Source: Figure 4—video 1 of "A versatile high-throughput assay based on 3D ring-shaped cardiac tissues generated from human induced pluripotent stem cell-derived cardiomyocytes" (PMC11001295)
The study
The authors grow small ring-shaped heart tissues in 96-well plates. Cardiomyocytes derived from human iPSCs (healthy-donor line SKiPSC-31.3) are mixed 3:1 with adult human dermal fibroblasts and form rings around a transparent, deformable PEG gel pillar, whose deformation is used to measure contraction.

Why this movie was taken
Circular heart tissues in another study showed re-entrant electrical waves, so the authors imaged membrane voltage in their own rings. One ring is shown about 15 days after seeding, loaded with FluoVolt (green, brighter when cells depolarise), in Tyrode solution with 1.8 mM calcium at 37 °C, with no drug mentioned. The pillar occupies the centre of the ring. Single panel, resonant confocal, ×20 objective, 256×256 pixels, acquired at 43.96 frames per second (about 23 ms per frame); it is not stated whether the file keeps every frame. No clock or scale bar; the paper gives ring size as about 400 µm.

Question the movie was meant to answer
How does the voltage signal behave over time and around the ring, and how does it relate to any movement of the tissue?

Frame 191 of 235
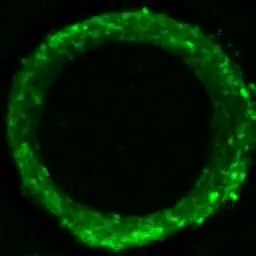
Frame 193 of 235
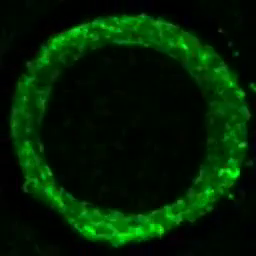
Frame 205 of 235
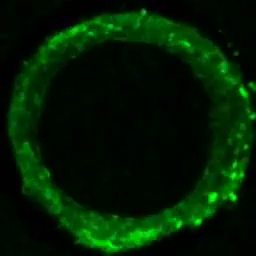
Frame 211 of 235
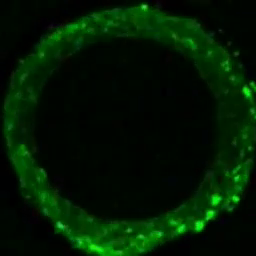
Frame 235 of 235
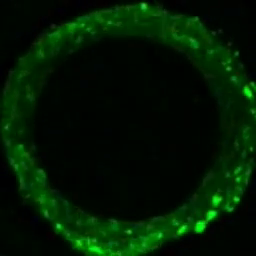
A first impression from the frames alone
The pacemaker skips or delays its seventh beat after six regular ones. Six upstrokes came 34 to 37 frames apart. After the onset near frame 189, no sector brightens or shortens by frame 235, about 46 frames later. The wall stays wide and dim all round, so this is absence of any visible action potential, not contraction failure after firing. Possible causes are slower diastolic depolarisation, failure of the impulse to leave the pacemaker, or bouts of beating separated by pauses. An edited or unevenly sampled file could also produce it.

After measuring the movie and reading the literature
One heart ring's seventh beat comes late
In the one dye-loaded ring filmed, six evenly spaced beats are followed by a quiet spell at least a quarter longer than the usual interval, and the film ends before showing whether the next beat was merely late, was missed, or the start of a rest.

What cannot be tested comes first. One ring carries the dye, one long interval is seen, and the film ends inside it. No long timestamped recording, low-light control or drug test is available, so its cause is open.

What is seen is solid. The ring beats six times, with voltage upstrokes 34.1 to 36.6 frames apart, mean 35.7. A seventh was due near frame 226. It has not come when the file ends at 235, so the interval is at least 45 frames, 26% above the mean. The quiet is both electrical and mechanical: a rule that finds 6 of 6 beats finds none in frames 214-235, and the pillar stays within 1% of its resting size. This is absent excitation, not failed contraction. Small local events are less certain: a fair comparison among diastoles shows no excess, and artificial patches were found in 58 of 60 trials at 50% brightening but only 3 of 60 at 15%.

File faults do not readily explain it. No frames are frozen or repeated, and beat six relaxes at the pace of beats four and five. Dropped frames would make the real gap longer. Finer sampling of the still tail alone would mimic it; the last ten frames are marginally less noisy than earlier ones, and Figure 4C is not surely an independent clock.

The title claims too much. A skipped cycle would end near frame 261, so 'late', 'missed' and 'resting' cannot be separated. Ordinary variation of automaticity is my preferred reading. Light or dye stress is the main rival: voltage duration shortens over the beats, and none of the seven undyed rings shows a long interval, though six were followed for only three or four.

The paper calls its rings regular. Figure 4C plots this recording but stops near frame 228, before the delay is clear. Figure 4A already shows unequal successive intervals among 24 untreated rings, mainly slower ones. Rat engineered tissue is known to fire in bursts separated by pauses. What is new is one electrically silent long interval in one human ring.

A bout between two pauses is possible, since the clip opens in quiet with its strongest beat, but ten quiet frames fit a normal diastole. Minutes-long recordings of dyed and undyed rings at several light levels would decide.

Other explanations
1. Light or dye stress slowing the pacemaker, about 25%; cannot be tested here. For: continuous confocal illumination with FluoVolt; half-height duration falls 20.1, 18.6, 17.7, 16.9, 16.3, 16.5 frames; 0 of 7 undyed rings show the event. Against: intervals do not drift beforehand and contraction of beats 3-6 is steady; the duration is confounded by movement. Organic dyes are described as potentially phototoxic.
2. Edited, appended or unevenly sampled ending, 5-10%. For: the file appears thinned to about 30 fps, Fig. 4C may derive from the same file and so is not an independent clock, the last ten frames are marginally quieter, and a still tissue carries no motion clock. Against: no duplicates, similar noise, uniform beat-6 relaxation. Dropped frames would only lengthen the gap; finer sampling of the tail alone is needed.
3. Exit block, under 5%. No local upstroke by sector or by patch, with detection good at 50% brightening, fair at 30%, poor at 15%; one optical plane only.
4. Voltage fired without contraction: rejected.
5. Focus loss or bleaching: rejected, as the diastolic brightness is level over seven diastoles.

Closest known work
Nearest opened: PMC4160570. Rat engineered heart tissue, without test drug, beats in 8-10 s bursts separated by 30-40 s of inactivity. Same: spontaneous pauses in engineered tissue. Differs: rat, 50 nM epinephrine, 4.4-4.6 Hz, contraction only. Left as new: only that one human iPSC ring with a voltage dye shows an electrically silent long interval.
PMC6773847 (opened in passages): human ES/iPSC clusters, mean interval CV 0.02-0.03 at about 1.3 Hz, matching our first five intervals (0.03); no single pause in the passages read; its protocol removes outliers.
PMC8178324 (opened in passages): interval CVs of human ES clusters; no pause in the passages read.
PMC7070090 (opened in passages): Li et al. rings; those without re-entry beat at 0.21 Hz; calcium imaging.
PMC9332902 (opened in passages): dye phototoxicity stated as a limitation, no pause in the passages read.
PMC4337365 (not opened; abstract opening): stochastic clocks in sinoatrial cells.

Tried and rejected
Frozen, repeated or looped tail: not found. Proof of thinning from 43.96 to 30 fps by step irregularity: best ratio about 1.5, barely above the shuffle maximum and also seen in still frames (likely codec), so inconclusive. Local depolarisation in the pause: a first test gave tail pixel z up to 5.1 against 4.1 in reference frames, but those frames set the baseline; the fair leave-one-out repeat shows no excess. Earliest-activated sector: the ranking at the foot of the upstroke differs from beat to beat (left side highest at 189 only partly so elsewhere), so no pacemaker site could be named. Strength against previous interval in beats 2-6: no relation. Literature on paroxysmal starting and stopping in cultured cells: search returned nothing relevant.

